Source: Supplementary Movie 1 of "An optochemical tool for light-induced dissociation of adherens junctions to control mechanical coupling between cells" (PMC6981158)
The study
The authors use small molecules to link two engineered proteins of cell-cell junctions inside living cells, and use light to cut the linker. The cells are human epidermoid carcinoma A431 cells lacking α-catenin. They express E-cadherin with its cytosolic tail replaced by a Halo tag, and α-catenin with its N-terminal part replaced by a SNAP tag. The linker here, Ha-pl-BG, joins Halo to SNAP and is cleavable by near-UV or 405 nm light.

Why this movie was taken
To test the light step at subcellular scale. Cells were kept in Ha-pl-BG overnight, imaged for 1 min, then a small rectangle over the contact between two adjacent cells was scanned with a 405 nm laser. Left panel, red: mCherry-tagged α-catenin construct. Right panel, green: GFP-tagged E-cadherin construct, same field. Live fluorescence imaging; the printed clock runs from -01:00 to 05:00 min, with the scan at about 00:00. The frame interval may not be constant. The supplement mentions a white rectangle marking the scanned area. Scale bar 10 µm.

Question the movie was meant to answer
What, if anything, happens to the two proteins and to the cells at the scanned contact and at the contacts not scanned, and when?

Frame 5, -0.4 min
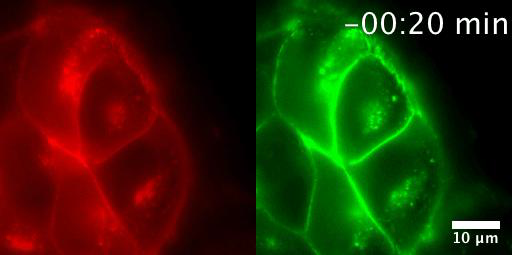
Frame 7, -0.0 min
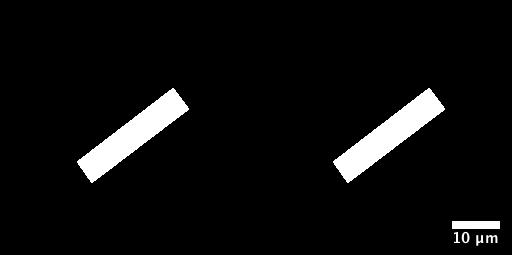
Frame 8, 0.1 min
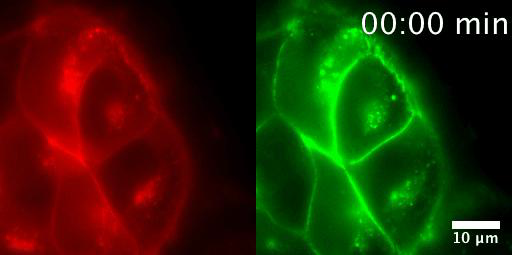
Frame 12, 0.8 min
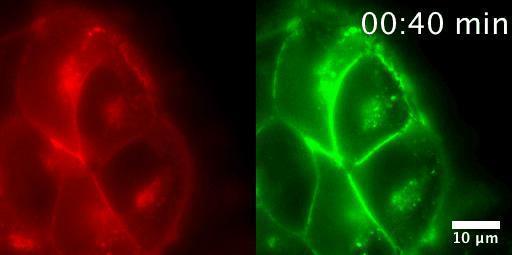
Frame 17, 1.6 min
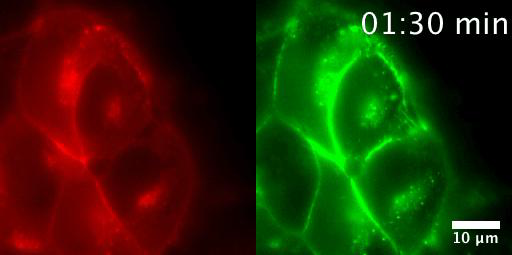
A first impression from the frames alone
Adhesion outlasts most of the α-catenin loss by tens of seconds. Frames: α-catenin's line drops by the first image after the scan, yet E-cadherin stays continuous. Clear recession appears only at about 0:20–0:40, with abrupt loss at the outer end between 0:40 and 0:50. Inference: ectodomain bonds without an actin link carry junctional load for a while, so the lag may report bond lifetime under load, stepwise loss of residual linked complexes, or the time the cortices take to contract.

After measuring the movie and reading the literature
Cut contact keeps its cadherin line for tens of seconds
In the one contact filmed, when light cut the link between two junction proteins, the inner protein's line dimmed by the first image while the outer adhesion protein stayed as a line for about half a minute before the contact came apart from its ends, as the source paper itself reports.

Cells hold together at adherens junctions because E-cadherin on each surface binds its partner outside and, through α-catenin, is tied to actin inside. This movie cuts only the inner link, at one contact. The first reader noticed that the contact opens tens of seconds after α-catenin leaves.

What was not tested comes first. There is one scanned contact. No movie varies light dose or load, and Movie 3's first image after the cut is too late to time a lag. The cause is therefore open.

The order of events is seen in 1 of 1 contact. The α-catenin line fell by about 60–70% by the first post-scan image, while E-cadherin dipped about 13% and then recovered, holding to fifty seconds. The line was 17.3 µm before, 16.7 µm at 0:20, 15.3 µm at 0:40 and 11.2 µm at 0:50, after an abrupt loss at the outer end; three of four thresholds agree on that interval, and the strictest puts the jump 10 s earlier. One usable unscanned contact kept both proteins. With an uncleavable linker both lines survive 350 nm light.

Several measurements go against a simple story. Red excess at mid contact climbed again, to within about 40% of its starting level at 0:40–0:50. It may be uncut complexes, or bleed-through: the red/green ratio stays near that seen after a full cut in Movie 3. The inner end was already creeping before the scan, so a small recession beginning with the cut cannot be excluded. Optical flow could not show when the cortices begin to move. Cytosolic red near the contact fell later, though not in the first image.

The leading account is that cadherin clusters freed from actin persist, then the contact fails from its ends. Bond lifetime under load, slow contraction, leftover linked complexes and desmosomal tethers (Fig. 4c) all remain possible.

The paper already reports the lag. Its text says that E-cadherin stays fairly stable until detachment about 30 s after irradiation, and that cadherins off actin stay clustered but cannot hold the cells. Fig. 3b plots it from 2 s images; at that line, across mid contact, the shift starts nearer 60 s by my reading. One test the reader proposed, faster imaging, is thus partly in print. Only the end-by-end timing, in one contact, was not found there.

Verdict: observation confirmed in one contact, mechanism undecided, finding in the source paper.

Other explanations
1. Time for the cortices to contract sets the lag (about 35%). For: the contact bows as it shortens. Against: optical flow found no onset, but its noise was too large for that to count. Untested.

2. Stepwise loss of residual linked complexes (about 25%). For: red excess of 7–13 persists at mid contact to 1:20, rises between 0:00 and 0:50, and goes with the green; at the outer part it reaches zero at 0:50 as the line is lost; the kymograph has a faint red line to roughly 60 s. Against: its ratio to green is close to the Movie 3 post-cut floor, so bleed-through or overlapping membranes could give it. Untested without a dose series.

3. Desmosomes or tethers hold the contact (about 15%). For: Fig. 4c. Against: not imaged in this pair.

4. The red drop is mCherry bleaching (about 10% as sole cause). For: red in the upper cell's cytosol near the contact later fell from 112–116 to 92 by 0:50 and whole-panel red fell from 78 to 73. Against: in the first post-scan image that cytosol was 111.7 and the lower cell's 120.8 (117.7 before), while the line had dropped. The Ha-BG control was lit at 350 nm, not scanned at 405 nm, so it does not settle this.

5. Drift, focus or repeated frames: rejected; 1 of 1 usable unscanned contact is steady, drift is under 1 px per step, post-scan frames are distinct.

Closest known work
Nearest: PMC6981158 (source, opened): same cells, movie, lag and uncoupled-cluster idea. Left as new: only the timing at the two ends, in one contact.
PMC3847041 (passages opened): N-cadherin wild-type and mutant junctions taken apart by calcium chelation, imaged every 5 min; it breaks the outer bond, not the actin link.
PMC9299298 (passages opened): simulation in which cadherin cluster lifetime grows with cluster size; no light cut.
PMC10465726 (abstract only): continuum model of junctions with cadherin bonds and F-actin.
PMC7109027 (opened): author correction, not relevant.

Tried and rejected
Optical flow for early cortical motion: 0.1–1.8 µm/min in test and control regions alike, so it can neither show nor exclude an onset. Flank subtraction and the step-plus-line fit both leave uncertain red, because the two cells differ in brightness and the fitted step trades off with the line. Two control lines missed their contacts and were dropped. Movies 2, 7 and 8 were not opened: their descriptions give phase contrast, which cannot time the two proteins. Literature searches for light-cut junctions returned only the source paper as a direct match.

